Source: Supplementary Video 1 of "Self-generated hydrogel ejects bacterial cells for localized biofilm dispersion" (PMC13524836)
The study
The authors grow large Bacillus subtilis biofilms (more than a million cells) for days in a microfluidic chamber 3 mm × 3 mm wide and 6 μm high, so the biofilm is about 10 cell layers deep and nearly two-dimensional. They starve the biofilms for a time, return nutrients, and image them to study biofilm dispersion.

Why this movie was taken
It is part of the basic description of wild-type biofilms (undomesticated strain NCIB 3610) under this protocol: about 30 h growth in MSgg medium, 16 h in the same medium without carbon or nitrogen sources, then standard MSgg again. The movie falls after nutrients were returned. Single panel, phase contrast, 10× objective, no fluorescent marker; it shows part of one biofilm and the surrounding medium. Medium flows through the chamber; its direction in this view is not stated. The printed clock runs from 66 to 70 h, about 15 min per frame. Scale bar 200 μm according to the caption.

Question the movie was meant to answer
What happens to the biofilm and its cells after nutrients return, and where?

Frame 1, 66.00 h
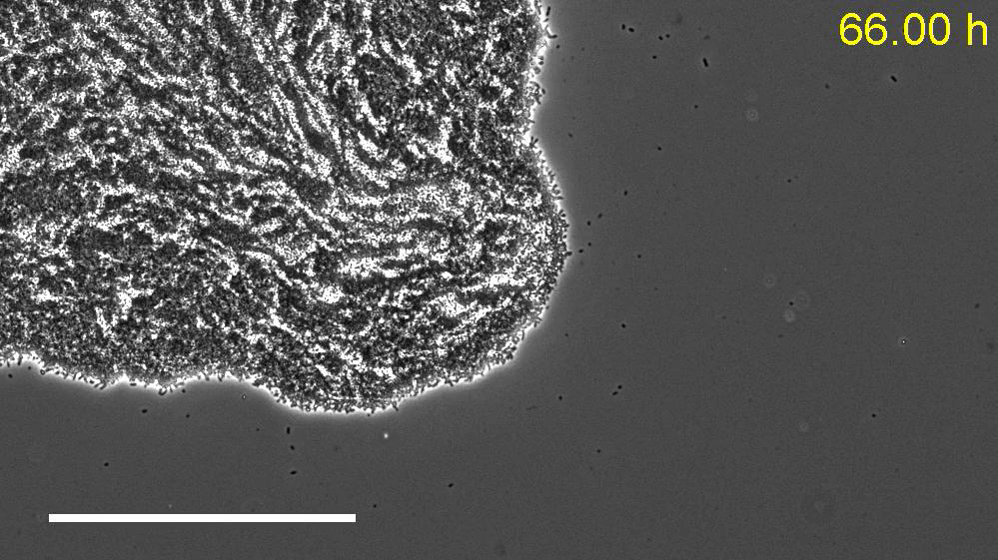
The biofilm is still a cohesive community, with a sharp, continuous border and only scattered cells outside it. In *B. subtilis* biofilms generally, cells are held together by a secreted matrix of exopolysaccharide and TasA protein fibres, and matrix producers, often growing as chains, coexist with motile cells and spores. Cells at the rim meet fresh medium first; their consumption limits what reaches the interior, so cells probably experience starvation and refeeding differently according to depth.

The experiment asks whether returning carbon and nitrogen makes this community resume growth, stay put or release cells, and in which region. If the clock counts from the start of growth, refeeding began about 20 h ago, so this is a late response.

Inside, wavy bands run through the lobe, consistent with aligned or buckled cell chains packed in matrix. The phase-bright patches could be spores, gaps or simply optical effects of about ten stacked layers, so they cannot identify cell state. At the rim, short rods project outward, suggesting a loosely held outermost layer. The isolated rods nearby may have been shed, be swimming or be stuck to the chamber; one frame cannot tell. No breach or large-scale loss of cells is evident yet.

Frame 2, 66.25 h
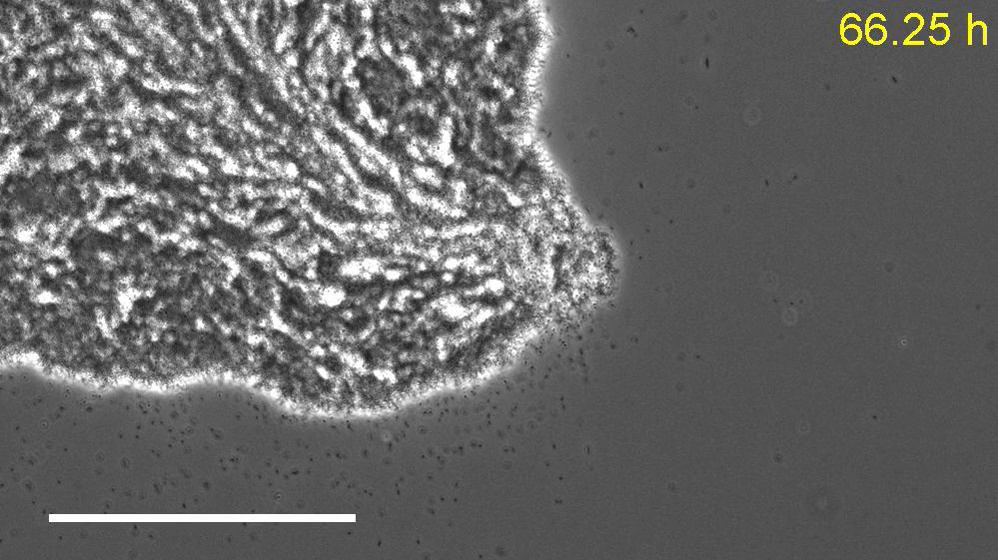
The biofilm has begun to give way at the tip of the lobe, and the cells behind that tip have already been rearranged far into the interior. Within 15 min a blunt mass of cells has pushed roughly 30 µm past the old border, while the rim on either side has barely moved. That is too fast and too local for division at the tip, since *B. subtilis* divides over tens of minutes to hours. Cells were probably pushed or swam outward through a weak point in the rim.

A curved tract running from the tip back to the edge of the view has lost its earlier pattern of bands and taken on a new one, whereas the dense flanks on both sides kept theirs. Softer focus coarsens everything but cannot explain that difference, so the tract is a mobile part of the interior and the flanks are held in place, probably by matrix. Around the tip the packing has become a looser, granular crowd.

Many more single cells now lie in the medium beneath the lobe, but not ahead of the tip; flow may be carrying them that way. This looks like the start of dispersal, although their exit point was not seen. Motility, matrix breakdown or internal pressure could each drive it.

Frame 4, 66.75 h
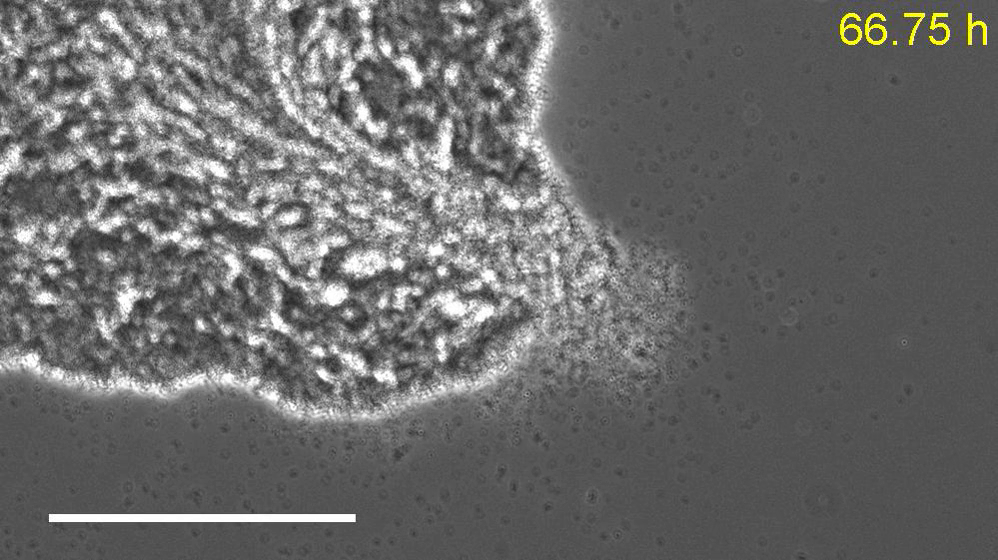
The biofilm is now releasing cells in bulk through the breach at the lobe tip, fed by the mobile tract behind it. The blunt mass has opened into a loose, granular plume reaching about 40 µm beyond its earlier front, and the bright border is gone there. This makes the tip a visible exit for cells.

Behind it, the wavy bands in the tract have been rearranged again within each 15 min step, becoming finer and more streamlined toward the opening. Dense patches on both sides hold their positions, as does the rim away from the breach. Interior cells are therefore probably streaming out between stationary, matrix-held regions, rather than the rim eroding evenly.

A companion movie of another wild-type biofilm in this study shows a similar layout: cells expressing the flagellin (*hag*) reporter fill one tract, flanked by cells expressing the *yqxM* matrix reporter. By analogy, this tract may be a domain of motile cells that reached the rim, rather than matrix-bound cells that have just come loose. Local matrix loss, swimming and pressure from growth in the confined chamber remain possible drivers; phase contrast cannot separate them.

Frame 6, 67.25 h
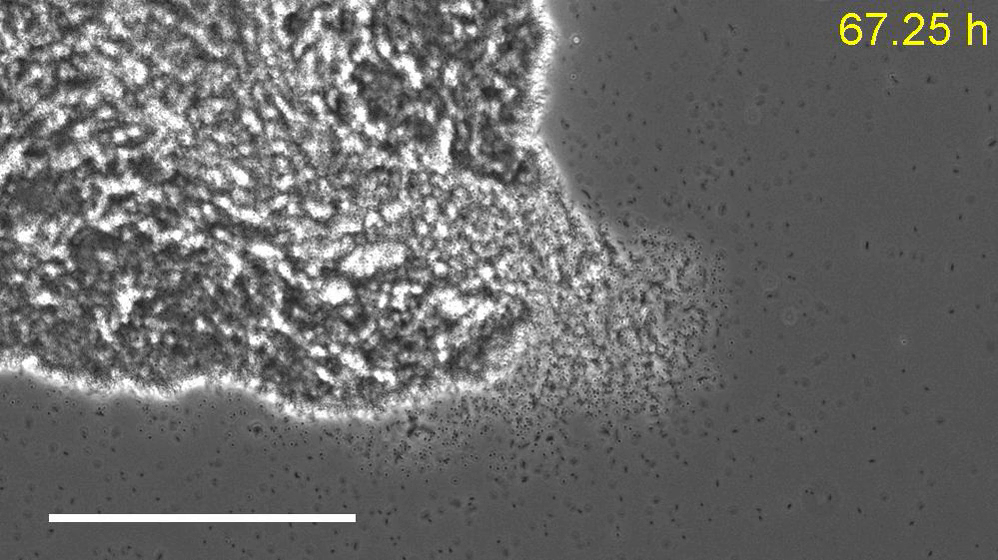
The biofilm keeps losing cells through the tip, and the mobile tract feeding it becomes more disordered while staying within the same borders. Its streamlined bands have broken into a mottled texture, and a ring-shaped feature at its margin, still intact at 67.00 h, is no longer recognisable. The dense flanking patches and most of the rim stay put. Aligned packing has probably given way to a more mixed, mobile crowd, without more of the flanks coming loose; sharper focus exaggerates the graininess.

The plume's front has advanced only about 20–25 µm in 30 min, more slowly than before, while its cells also spread beneath the lobe. Swimming *B. subtilis* averaged about 16–24 µm per second in one study (PMC9069135), so this persistent crowd probably includes many cells that are non-swimming or loosely tethered, or is continually replenished as others leave.

The plume resolves into separate dots and short rods, with no obvious long chains. Rods also lie ahead of the tip, so flow is not carrying them only beneath the lobe.

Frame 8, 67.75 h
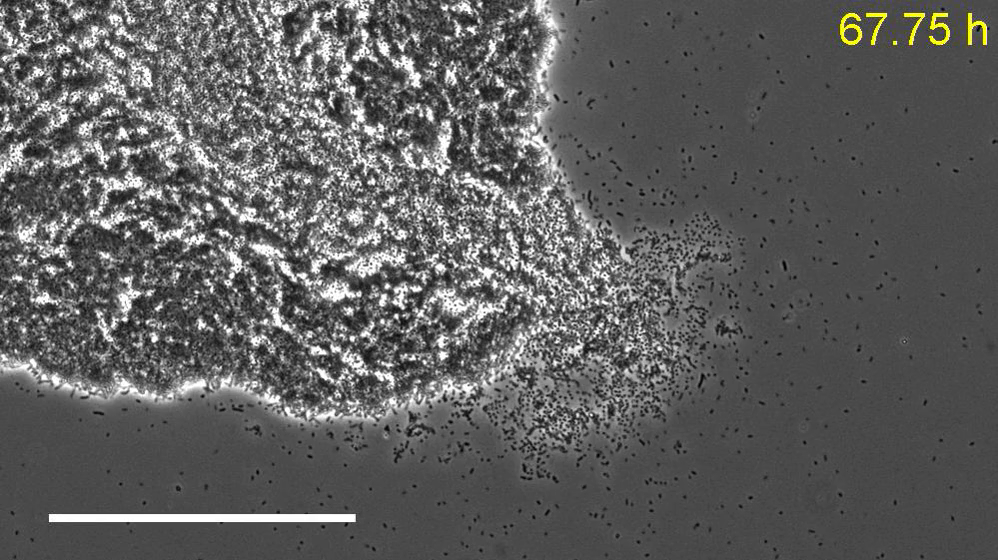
The biofilm is still feeding cells toward the tip, but the crowd outside has almost stopped advancing: its front gains only about 15 µm in 30 min, nearly all in the first half. Instead it spreads sideways beneath the lobe and separates into clusters and gaps, with single cells now distinct. Some clusters, one at the front and one under the rim, keep their places for at least 15 min, so those cells are not swimming freely; they are probably stuck to the chamber or held by leftover matrix. The lingering crowd is therefore at least partly a retained residue, while faster cells could leave unseen between frames.

Inside, the tract behind the tip now has a fine, cell-scale texture reaching to the edge of the view and still changes completely between frames, whereas bands in the lower flank keep their positions. Sharper focus explains some of the graininess everywhere, but not this contrast. The tract is no wider than before, so cells probably continue to pass along it from deeper inside between matrix-held flanks, with the rim elsewhere intact. Whether the tract has thinned cannot yet be measured.

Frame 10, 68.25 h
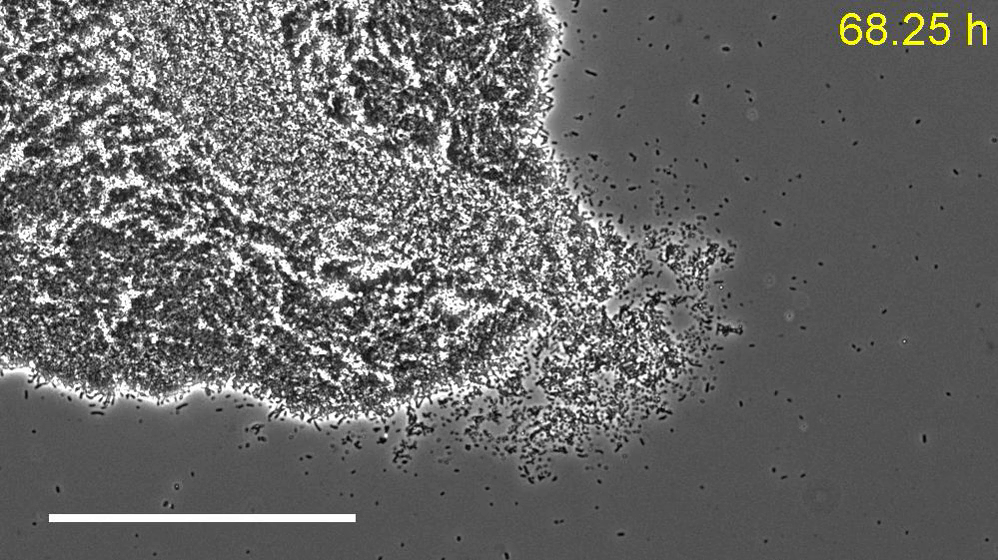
The biofilm sends out another surge of cells, which then partly drains away and leaves a clumped residue. By 68.00 h the crowd beyond the tip has become denser and filled most of its gaps, although its front has not advanced. Fifteen minutes later, cell-free channels cut through it, including one along the old rim, and far fewer single cells remain in the medium. Supply from the breach therefore varies, probably falling behind departure after the surge. Swimming or flow could have removed the loose cells.

The clusters at the front and under the rim have now kept their places for 30 min or more, supporting attachment to the chamber or leftover matrix. The new clumping could be retained cells exposed as others left, or cells re-aggregating.

Inside, the tract behind the tip now shows an even, cell-scale texture, partly because focus has sharpened, and its cells are still rearranged between frames while the dense flanks beside it persist. The tract is not spreading into those flanks; if anything its mobile part is slightly narrower. Cells are therefore probably renewed along a fixed path, though phase contrast cannot show how many layers remain.

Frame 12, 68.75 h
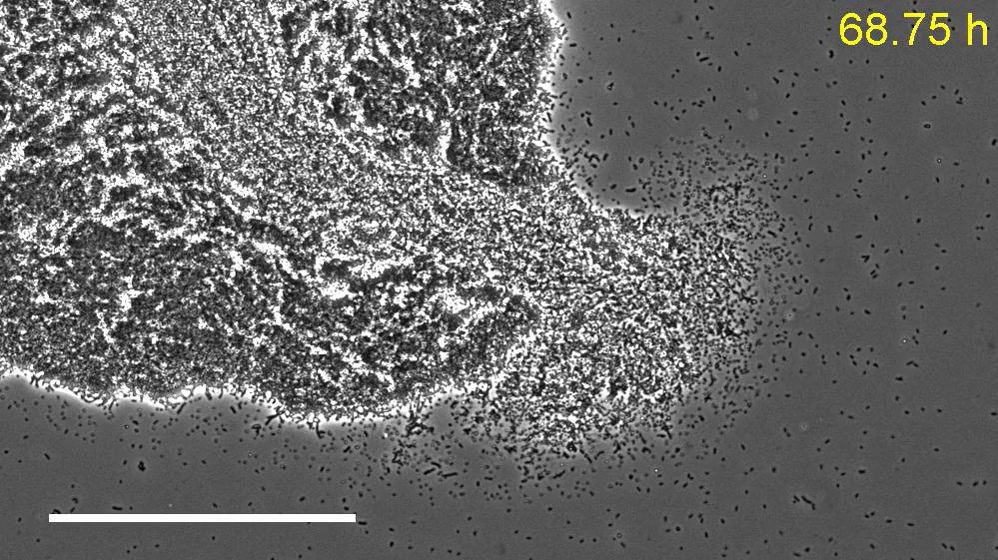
The biofilm releases its largest pulse of cells so far, almost all of it in the last 15 min. Until 68.50 h the clumped residue stayed in place while the channel along the old rim partly refilled. By 68.75 h cells had filled most of the gaps, the front had advanced about 40 µm, and many more single short rods lay in the medium. Division cannot supply so many cells so quickly, so they probably came from the loosened tract, where a mobile crowd may build up until it escapes. Release is therefore intermittent, perhaps because retained clumps briefly obstruct the exit.

The plume now grades into separate cells ahead, above and below the tip, as expected if many swim, though flow or drift could also spread them. The front cluster is no longer distinguishable, either buried or dislodged, whereas the one under the rim remains recognisable.

The dense flanks and their rim hold. The tract remains crowded despite this loss, suggesting replenishment from deeper inside.

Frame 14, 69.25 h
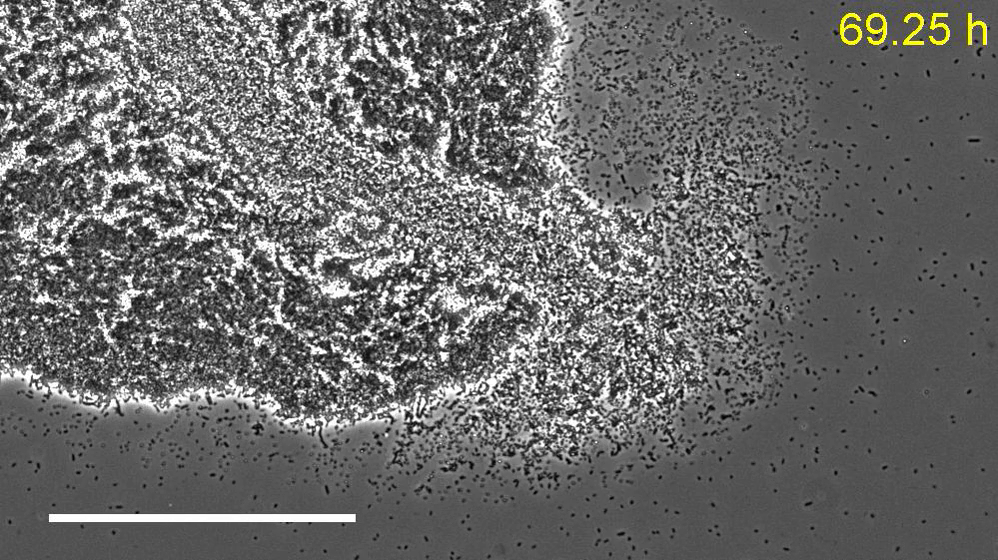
The biofilm's released cells now spread mainly around the tip and along the upper flank, rather than farther ahead. In 15 min a sparse swath of separate short rods entered the bay beside that flank, and by 69.25 h it reaches the edge of the view, while the forward front gained only about 10-20 µm. The swath has a fairly distinct outer edge and leaves a pocket against the old rim nearly empty. Free swimming alone should blur such an edge within minutes, so slow drift, weak local flow or contact with the chamber surfaces probably shapes it. Cells also extend along the lower rim, so no single direction is established.

The plume looks slightly looser, as if the last pulse is spreading out while supply continues. Inside, a dark, compact band between the tract and lower flank has broken into granular texture, whereas landmarks deeper in that flank stay fixed. This is probably a small, local loss of cells from the tract's margin: the mobile tract as a whole keeps its width, with matrix-held regions still resisting.

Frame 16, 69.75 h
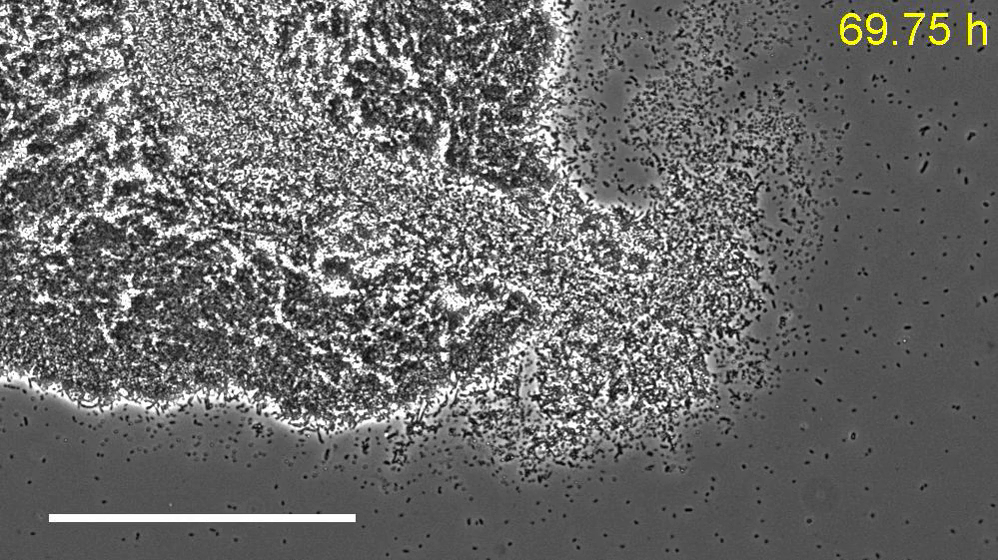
The biofilm keeps mobilising interior cells, but the crowd outside is draining on its lower side while still feeding the swath along the upper flank. By 69.75 h fewer loose cells remain beneath the lobe, the clumped residue there has a sharper edge, and a narrow gap has reopened beside the old rim. This resembles the draining after the 68.00 h surge, supporting pulsed release in which loose cells leave and clumps stay. The swath's outer part has become denser, while the nearly empty pocket has lengthened along the flank. That asymmetry favours local flow or drift over free swimming alone, though swimmers could be carried with it.

Inside, bands at the tract's lower margin have become finer and drawn out toward the tip, mostly since 69.50 h, while landmarks just below stay fixed. Cells there are probably being sheared loose and joining the outflow beside matrix-held neighbours. The tract remains full, so loss from it is probably being replenished from deeper inside.

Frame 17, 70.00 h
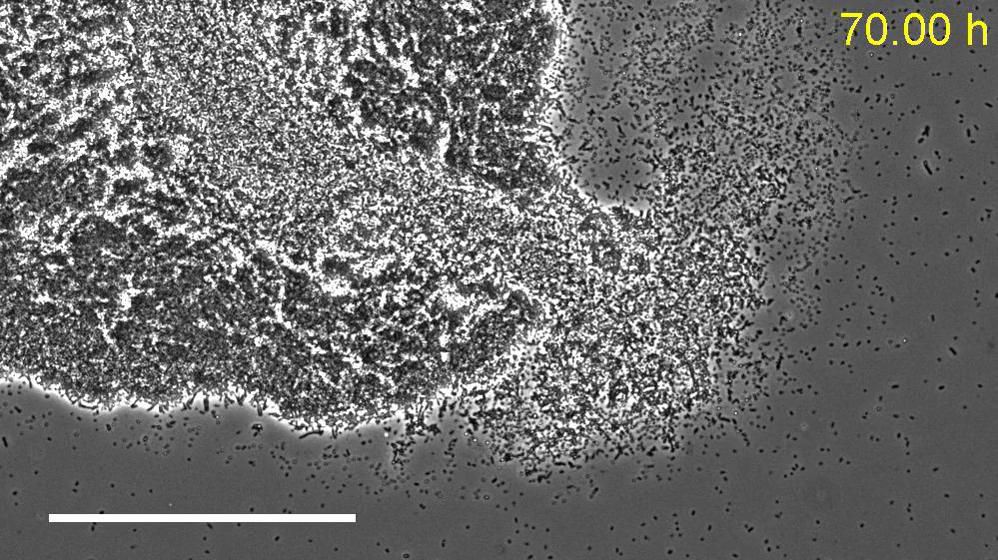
The biofilm is still exporting cells through the tip, and most of the new arrivals join the swath along the upper flank. In 15 min that swath has become denser and more continuous, and its outer edge has moved perhaps 10–20 µm, while the main plume's front has advanced by no more than about 10 µm. Separate short rods have now entered the nearly empty pocket beside the flank, so it was not a lasting barrier to cells; a shift in drift or swimming by some cells could explain this. The narrow gap beside the lower rim has also largely refilled, so the draining seen there was temporary, as expected if release is pulsed.

Inside, the tract remains crowded and granular between flanks whose main landmarks stay fixed. Over these four hours, the biofilm has therefore dispersed part of its interior along one persistent path and through one opening. Its remaining rim not only stayed but crept outward by roughly 10–15 µm, probably through growth of the cells there. A domain of motile cells escaping between matrix-held neighbours is a plausible explanation, as is local matrix loss, but phase contrast shows neither directly.

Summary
The biofilm behaves as cohesive flanks around a mobile tract of interior cells that empties through one opening. At 66.00 h its border was continuous and its cells lay in wavy bands. By 66.25 h cells had pushed through the lobe tip, and a tract reaching back to the edge of the view had already been rearranged while the flanks beside it kept their pattern. By 66.75 h a loose plume was leaving at the tip. From 67.25 to 68.25 h the tract lost its bands to a cell-scale texture, but it did not widen, and the dense flanks kept their landmarks throughout. Export came in surges, near 68.00 h and most strongly at 68.75 h, with partial draining between them and clumps left behind. From 69.25 to 70.00 h released cells spread along the upper flank, and the tract stayed crowded, suggesting supply from deeper inside. In *B. subtilis* generally, single cells tend to express motility or matrix genes but not both (PMC6282208). A companion movie of another wild-type biofilm in this study shows a flagellin-reporter tract between matrix-reporter flanks. The mobile tract here is therefore probably a domain of motile cells; local matrix loss and growth pressure could also contribute.

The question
The movie answers partly. After nutrients return, part of the interior leaves through one opening at the lobe tip, while the flanks and most of the rim remain and the rim advances slightly. The frames at 66.00 and 66.75 h show the breach, 68.25 h the tract beside persistent flanks, and 69.25 and 70.00 h the continued spread outside. This shows where dispersal occurs in this view: locally, mostly as single cells and short rods, not as break-up of the whole biofilm. It does not show why: phase contrast at 15 min intervals reports neither matrix, swimming nor gene expression, and the companion reporters mark cell types in a different biofilm. Without an unfed control or the rest of the biofilm, the movie cannot show that refeeding triggers release or how general the pattern is.

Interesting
The intact rim moved outward roughly 10–15 µm between 66.00 and 70.00 h, fairly steadily, while landmarks farther inside stayed fixed. Rim cells may be growing while interior cells leave; swelling or pushing from within is possible. I am confident of the movement, unsure of the cause. Tracking labelled rim cells and a growth reporter would test it.

Release was pulsed, although the tract moved in every interval and stayed crowded. Mobile cells may accumulate behind clumps until pressure or swimming clears the exit. I am fairly confident of the surges, much less of this mechanism. Fast imaging with cell tracking, including in non-motile *hag* mutants, could separate swimming from pushing.

Some clumps outside held their places for 30 min or more while neighbouring cells disappeared; a small one under the rim was still in place at 70.00 h, more than two hours after it was first distinct. Dispersing cells may carry matrix or adhere to the chamber and seed new colonies. I am confident that they persisted, unsure why. Matrix staining, *epsA*/*tapA* reporters and longer imaging would distinguish these.

